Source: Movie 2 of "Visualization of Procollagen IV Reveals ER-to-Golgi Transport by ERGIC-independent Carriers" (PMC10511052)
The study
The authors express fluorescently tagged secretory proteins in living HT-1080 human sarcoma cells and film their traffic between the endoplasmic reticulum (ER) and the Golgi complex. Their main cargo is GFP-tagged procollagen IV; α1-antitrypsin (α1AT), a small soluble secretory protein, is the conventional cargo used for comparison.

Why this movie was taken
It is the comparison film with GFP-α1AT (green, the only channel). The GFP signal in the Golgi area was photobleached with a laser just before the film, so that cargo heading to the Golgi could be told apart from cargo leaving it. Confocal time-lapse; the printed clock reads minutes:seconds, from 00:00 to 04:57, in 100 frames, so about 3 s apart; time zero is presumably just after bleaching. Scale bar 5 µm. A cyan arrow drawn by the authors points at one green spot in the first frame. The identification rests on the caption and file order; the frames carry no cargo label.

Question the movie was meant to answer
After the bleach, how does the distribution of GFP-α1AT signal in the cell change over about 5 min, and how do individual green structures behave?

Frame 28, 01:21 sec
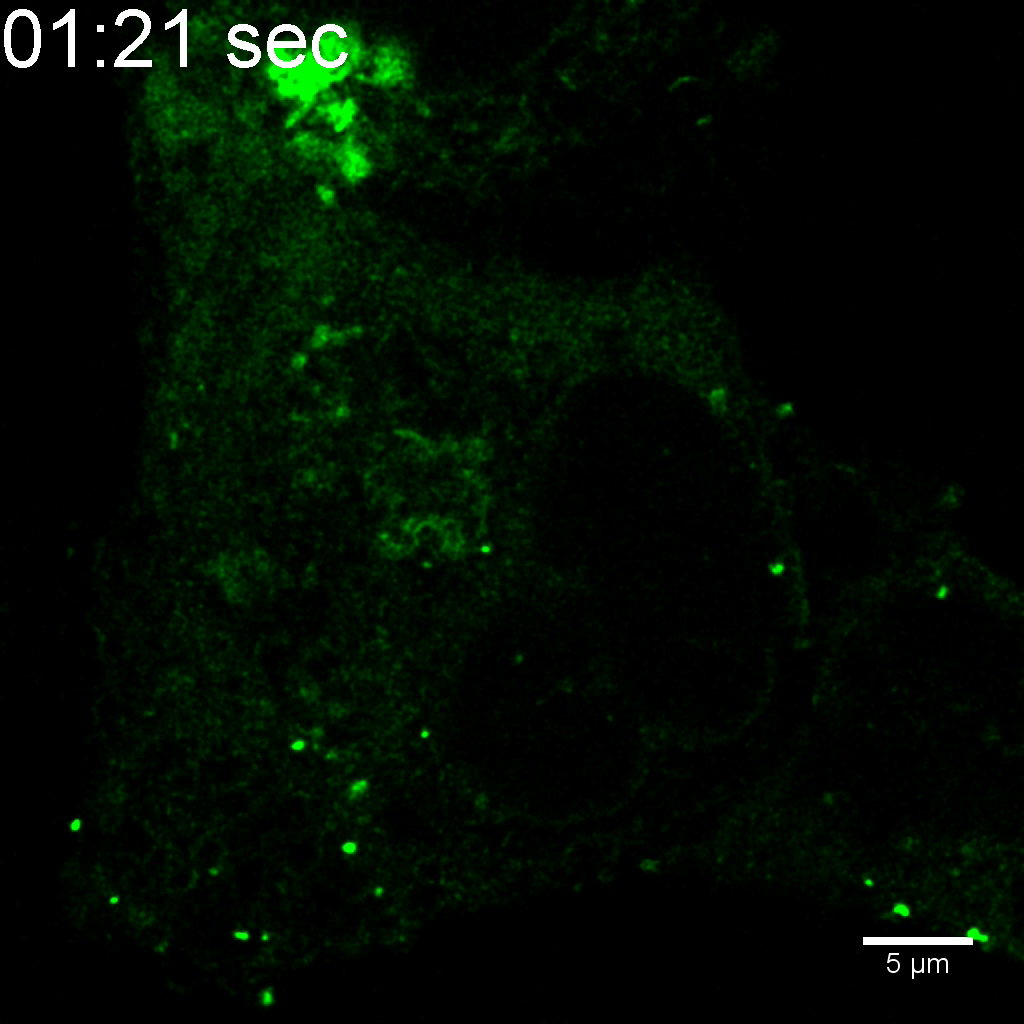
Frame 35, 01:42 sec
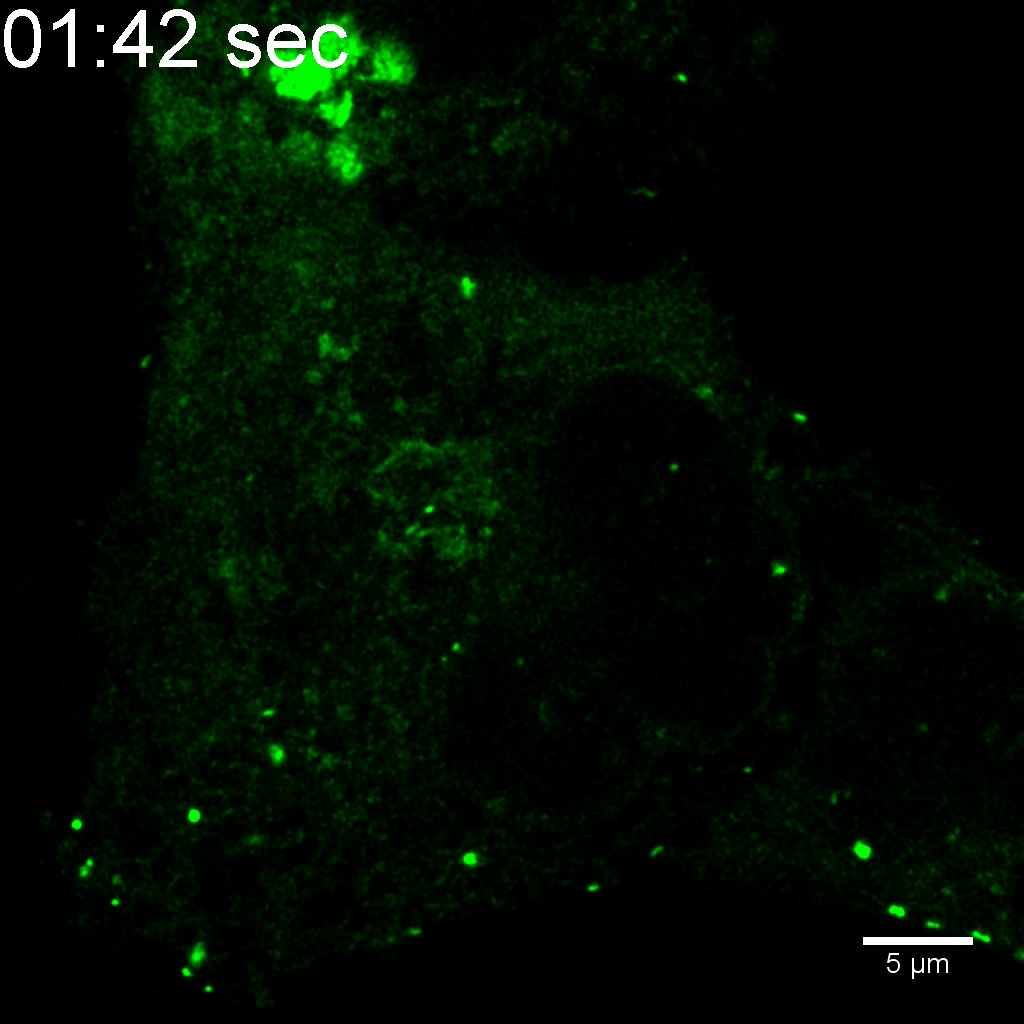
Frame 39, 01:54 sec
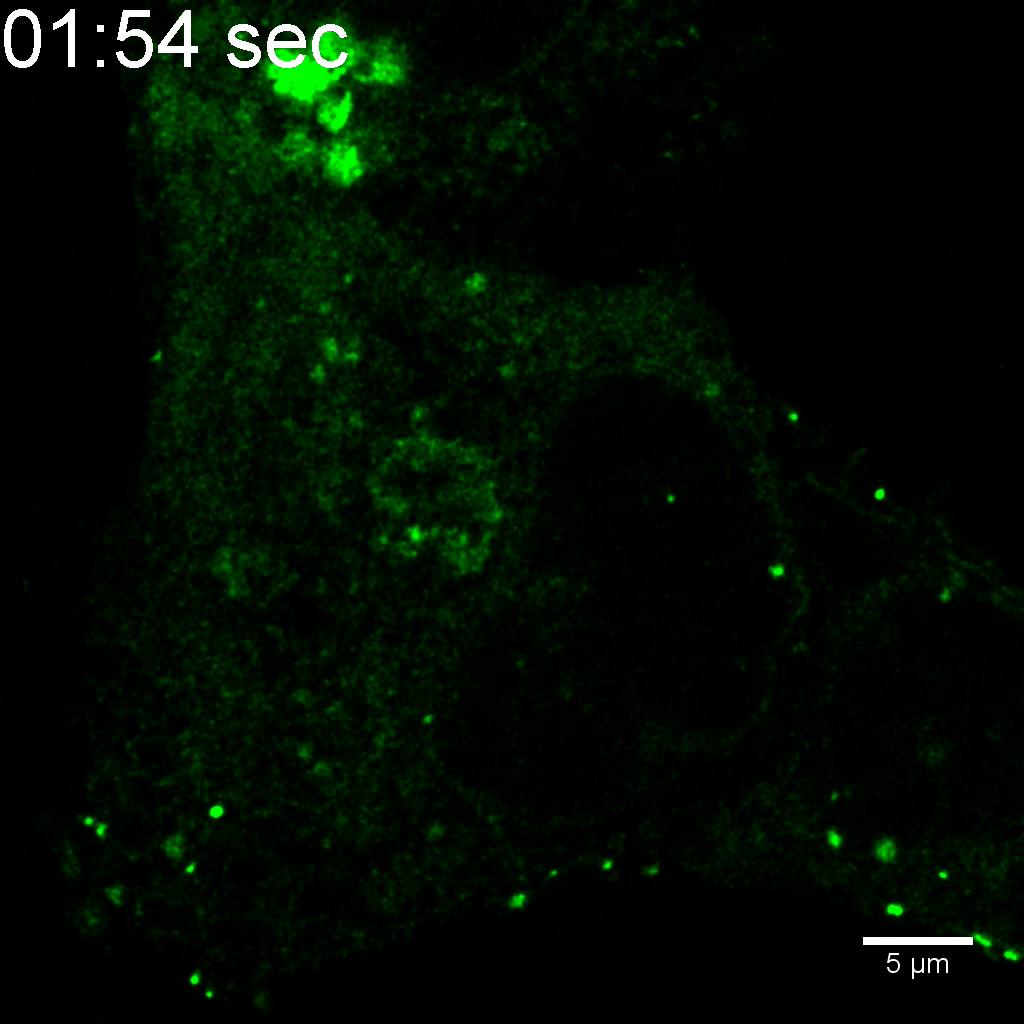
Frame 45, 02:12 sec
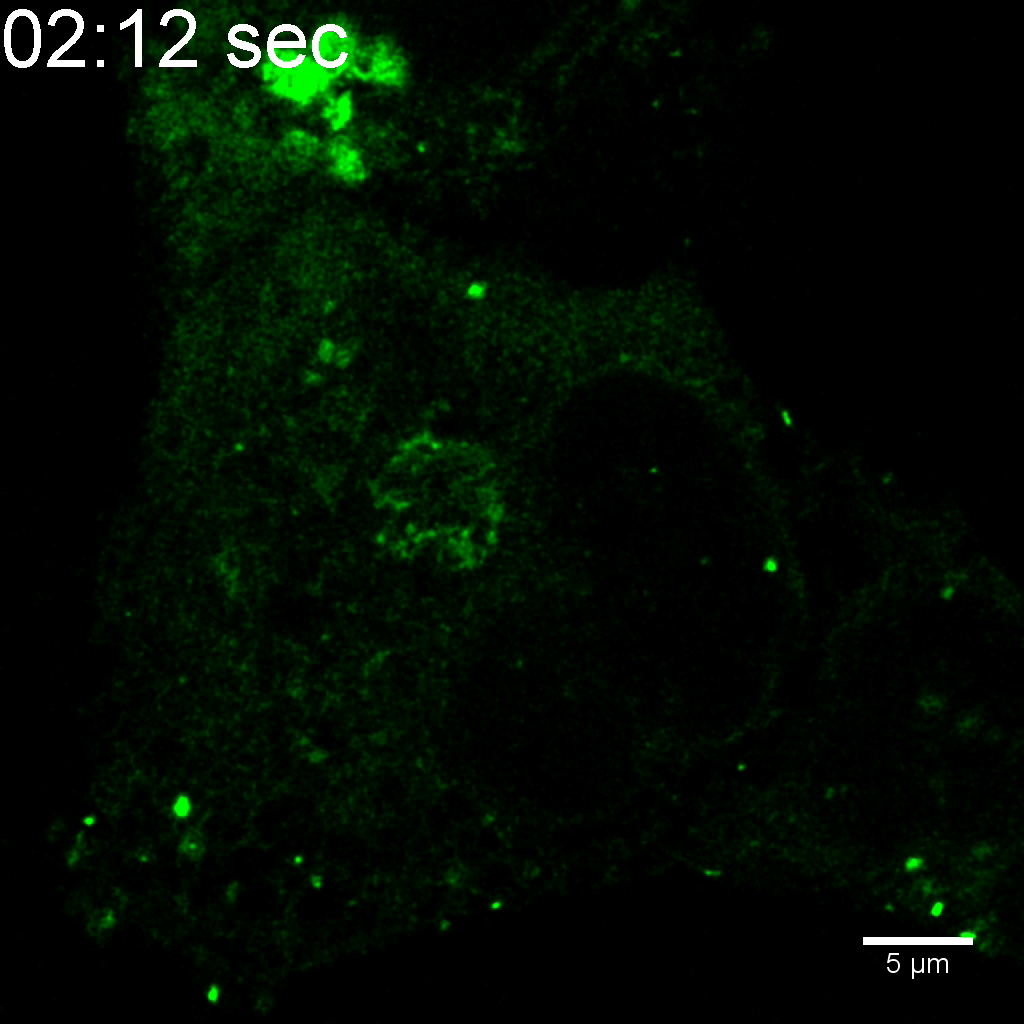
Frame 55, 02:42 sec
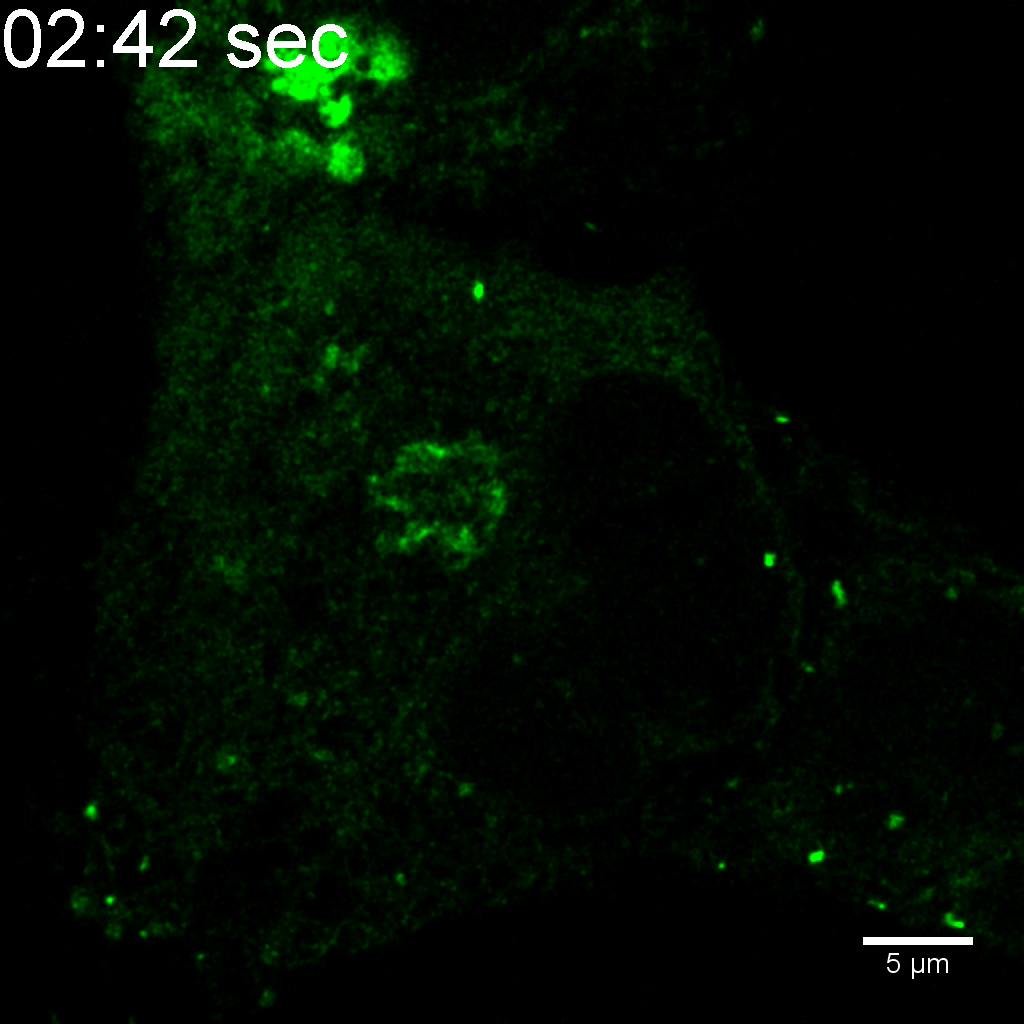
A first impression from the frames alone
A faint, slow body appears to join the Golgi's upper limb, which then becomes the brightest part of the ring. Seen: at about 01:33 a faint rounded body lies roughly 1-2 µm above the upper limb. It is still there at 01:48-01:54, and by about 01:57 a short spur or peak links that position to the limb. From 02:06 to 02:30 the same stretch of limb is the brightest and most continuous segment of the ring. The notes looked for delivery by sharp, fast puncta and did not follow this object. Inference: cargo may enter through a dim, slow intermediate-compartment element that becomes continuous with the ribbon, which would explain steady refilling without visible arrivals. The spur could instead be a ribbon strand coming into focus or a tubule growing out of the Golgi.

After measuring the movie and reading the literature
Faint blob briefly bridges to refilling Golgi
In one cell refilling its bleached Golgi, a dim cargo blob of ordinary size came within about 1.2 µm of the Golgi rim, was briefly linked to it by a faint thread and then faded, but the film does not show it merging or delivering its cargo.

What cannot be shown comes first. This is one event in one cell, one plane and one colour. Fusion, intermediate-compartment (ERGIC) identity and focus cannot be tested here, and two tests that could be run went against simple joining.

A dim body does lie above the refilling Golgi's upper limb. It is faint at frames 29-35 and clear at 36-39, and 0.41-0.50 µm wide, like ordinary puncta in this cell. At frames 39-40 a faint link reaches the limb, brighter than 99% of control positions; it recurs at frame 47. The limb sector then leads the ring. So the first reader saw real things.

Joining is another matter. The gap closes to about 1.2 µm, centre to ridge, and then widens again to about 1.7 µm at frame 43, unless the tracking swapped objects after frame 40. A spot remains at frame 44; nothing separate is left by 49-51. A second spot moves inward at frames 42-48, and it is a different one.

The signal budget is mixed. In favour, the limb grows about three times faster in frames 38-46 than on either side, and corridor plus limb show no jump. Outer loss coupled to inner gain is strongest here among 1,632 overlapping sector-times and in all six measuring choices. Against, the limb gains about 11k before the corridor loses anything, and the corridor ends below its level before the body appeared, so part of the loss is haze. Steps as large occur in 8.3% of sector-times, and outer loss does not predict inner gain in general (correlation 0.05; 12 loss events).

I favour a carrier making brief contact and handing over some cargo, at about 40%. A body leaving the plane beside independent refilling (30%) and a Golgi strand or tubule (25%) are close behind. The wider idea, that dim bodies explain steady refilling, is not supported: the loss is at most a fifth of ring gain in that interval and under 4% over the film.

The paper reports vesicles merging with the Golgi and shows this cell, but follows another punctum. Its Figure 4 finds nearly 70% of α1AT vesicles, 438 from 12 cells, positive for ERGIC53, which makes that identity likely for a carrier but not shown for this one. Pre-Golgi elements merging with the Golgi are long described. What is left is a single ambiguous example, worth fast volumetric imaging only if that is being done anyway.

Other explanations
1. The body passes near and leaves the plane, while the limb refills on its own. For: gap re-widens, prior brightening, limb gain first. Against: link at f39-40. Neighbouring regions do not show one shared focus shift, though the upper-left cluster dims about 19% from f38-40 to f46-50. About 30%.
2. A Golgi strand or tubule: either an outlying refilling strand, or a tubule growing from the ring, with the body as a bulge. For: link, spur at f45-48, retreat after contact, second patch up and to the right. Against: body is separate before any link; no clear outlier in the low-resolution pre-bleach picture. About 25%.
3. Chance or noise, including deconvolution texture. About 5%; peaks and link exceed controls.
4. Origin in the upper-left cluster: not supported; the cluster and the blob near (350,410) stay in place.

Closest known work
Nearest: PMC6182704 (review, passages read): pre-Golgi elements move stop-and-go and appear to merge with, or become, cis-Golgi; vacuoles and tubules in dynamic continuity. Same kind of event. Left as new here: only one measured example of a brief link beside a locally brightening limb.
PMC10511052 (source, opened): same cell, carriers said to merge; this object not described.
PMC8750537 (passages read): cargo tubules progressively incorporated into Golgi membranes; there with Arp2/3 inhibited and long tubules.
PMC11930776 (passages read): 400-550 nm procollagen X carriers and tubules with ERGIC53 in HT-1080 cells.
PMC4976911 (passages read): Rab1b puncta with limited movement; a p115/Rab1b tubule growing outward from the Golgi, which supports rival 2.
PMC7390636, PMC7603030 (passages read): ER-to-Golgi carriers in general. PMC9250382 could not be opened.

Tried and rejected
My first draft said the body joined the rim and that one inward track supported it: corrected, since that track (f42-48) is a second spot and the body's own track stays outside. Origin in the upper-left cluster: no. 1-2 µm body: no. Limb step alone as proof: no, 8.3% match. Drift as the cause of the step: no. Outer loss generally followed by inner gain: no; among 12 loss events only one other than this site had gain above the 90th percentile, and this site had 56th when timed on its largest loss. Overall correlation of outer and inner change is 0.05. Dim bodies as the main source of refilling: not supported.

